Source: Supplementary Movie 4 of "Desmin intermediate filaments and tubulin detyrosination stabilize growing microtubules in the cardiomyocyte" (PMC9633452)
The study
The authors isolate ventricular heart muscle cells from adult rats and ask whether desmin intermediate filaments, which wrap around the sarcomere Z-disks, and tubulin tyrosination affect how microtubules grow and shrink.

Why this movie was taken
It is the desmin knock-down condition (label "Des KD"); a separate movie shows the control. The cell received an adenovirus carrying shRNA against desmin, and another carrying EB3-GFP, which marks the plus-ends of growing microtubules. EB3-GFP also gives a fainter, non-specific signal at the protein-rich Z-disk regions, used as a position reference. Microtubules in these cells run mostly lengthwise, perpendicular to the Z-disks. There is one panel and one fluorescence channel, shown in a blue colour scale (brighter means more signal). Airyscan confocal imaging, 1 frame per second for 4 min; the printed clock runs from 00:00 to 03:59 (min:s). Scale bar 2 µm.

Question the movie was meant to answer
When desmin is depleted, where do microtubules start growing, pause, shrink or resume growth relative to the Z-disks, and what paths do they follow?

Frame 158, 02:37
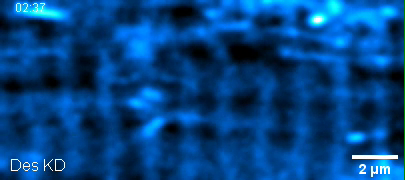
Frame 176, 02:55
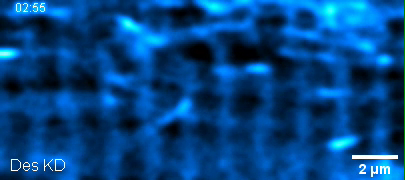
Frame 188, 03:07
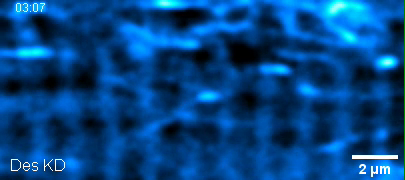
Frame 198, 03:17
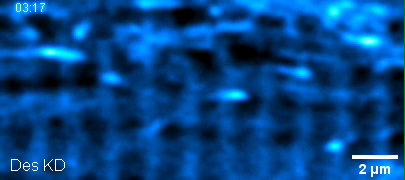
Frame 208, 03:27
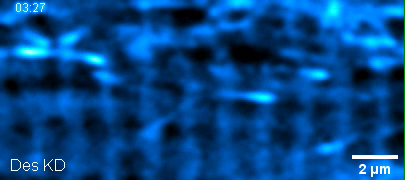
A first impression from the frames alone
One plus-end appears to grow for about 90 s across roughly five sarcomeres while keeping its EB3. The notes describe this comet in pieces. Joined across the sheets, its positions form one continuous path from about 02:29 to 03:59, covering very roughly 9 µm at about 0.1 µm/s. It hesitates near several Z-disks (before 02:59, 03:10-03:12, 03:45) and resumes each time. The first central comet looks similar, covering about 7 µm from 00:35 to 02:10, with one near-loss of EB3 in mid-sarcomere. Such runs suggest that a Z-disk encounter mainly slows these tips and seldom triggers catastrophe. The useful measure would then be the chance of surviving each Z-disk crossing, not the number of pauses. Whether desmin loss causes this cannot be judged from one cell.

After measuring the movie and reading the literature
Long microtubule run is the paper's own kymograph
In one heart cell depleted of desmin, one growing microtubule tip crosses between five and six sarcomeres in 90 seconds with no measurable stop at the Z-disks, and the authors already show this same run as their example.

Two tests the wider claim needs could not be run: a second desmin knock-down cell, and a tubulin label to prove that one microtubule carries the run. What follows is about one cell and two tips.

Microtubules in heart muscle cells grow lengthwise and meet a Z-disk about every 1.65 µm. The first reader joined several sightings into one long run and read it as a tip that hesitates at Z-disks and then resumes.

The run is real. A kymograph along its bent path gives one unbroken streak to the last frame. Between frames 150 and 240 the tip travels 9.8 µm at 0.109 µm/s, crosses six Z lines, and never falls below 1.45 times background. The first central comet covers 7.0 µm across four Z lines, with a stop or short retraction of 8-9 s about 0.75 µm from the nearest Z-disk. That may be a rescue or a second tip.

The hesitations at Z-disks are not there, in 0 of 2 tracks. The late comet's front moves at 0.109 µm/s near Z-disks and 0.103 elsewhere, with no stop of 5 s or more. The same test finds such stops in 4 of 4 control tracks, so it can see them. Stops under about 3 s would be blurred out.

Some measurements go against a tidy story. Only 4 of 14 control stops lay within 0.3 µm of a Z-disk, about chance, so I could not reproduce the paper's Z-disk-specific pausing from its two zoomed control movies. In the knock-down cell itself, a tip at lower right repeatedly fades and restarts near one Z-disk, so free passage is not universal there. Control tracks also cross several Z-disks, more slowly and with dimming.

The paper already shows this run. The lower kymograph of Fig. 2d has the same dark line, the same side streaks and the same long diagonal (matched by eye). The text says that on desmin depletion microtubules often grew past Z-disks without pausing; Fig. 2e-f reports fewer pauses and rescues and more catastrophes on the Z-disk. That Z-disks seldom trigger catastrophe therefore cannot be drawn from two long survivors. The suggested measure exists there too, inverted, as catastrophes per successful crossing in Fig. 4d, though not for desmin knock-down.

Seen: a continuous run, no Z-disk slowing, and its match to Fig. 2d. Untested here: that desmin loss removed the pauses, and by what mechanism; the support is the authors' pooled counts. In vitro, vimentin filaments reduce catastrophe and favour rescue. What remains new is only a missing bar: crossing survival for desmin knock-down against scramble. The finding is ordinary and already in the paper.

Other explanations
1. Z-disks slow the tip, which then resumes (first reader): 0 of 2 tracks slow near Z-disks by either method; about 7%.
2. Handover between comets: no gap or brightness dip in the late run, about 7%; for the first central comet, the break near frame 77-86 leaves about 35% for a second tip (inference).
3. A long survivor picked from many, not a desmin effect: not excluded. Control tracks also cross several Z-disks (ctrl upper 6.7 µm, lower 6.1 µm; Scram 3.6 and 4.1 µm), though with dimming to 0.23-0.36 of median contrast, so they may not be single runs.
4. Different cell or imaging conditions (growth speed, focus) explain the difference from controls: not excluded, one cell per condition.
5. Temporal blurring hides stops: could hide those under about 3 s, not the 5-16 s stops found in controls.

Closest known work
PMC9633452 (source, opened): the same comet in Fig. 2d with the same behaviour described; left over is only a per-crossing survival value for desmin knock-down. PMC8213705 (opened at passages): purified vimentin filaments lower catastrophe and raise rescue without changing growth rate; related principle, but in vitro, vimentin, no Z-disks. PMC6759837 and PMC10313560 came up in searches and were not opened.

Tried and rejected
Two local-maximum trackers and a ridge follower stuck on the fading trail after about frame 215; their speeds were discarded. A dynamic-programming path and half-maximum front and peak tracking from hand-placed guide points replaced them. Faster movement at Z-disks by peak tracking (39th of 40 phase shifts) was not accepted as biology, because the front method shows almost no difference. My earlier reading by eye of 20 and 40 s control pauses on two Z-disks was withdrawn: measured, the first is 11 s at 0.13 µm by front (0.47 by peak), and the second breaks into several stops mostly 0.3-0.7 µm off. Per-crossing survival was not attempted: too few comets, no second knock-down cell.

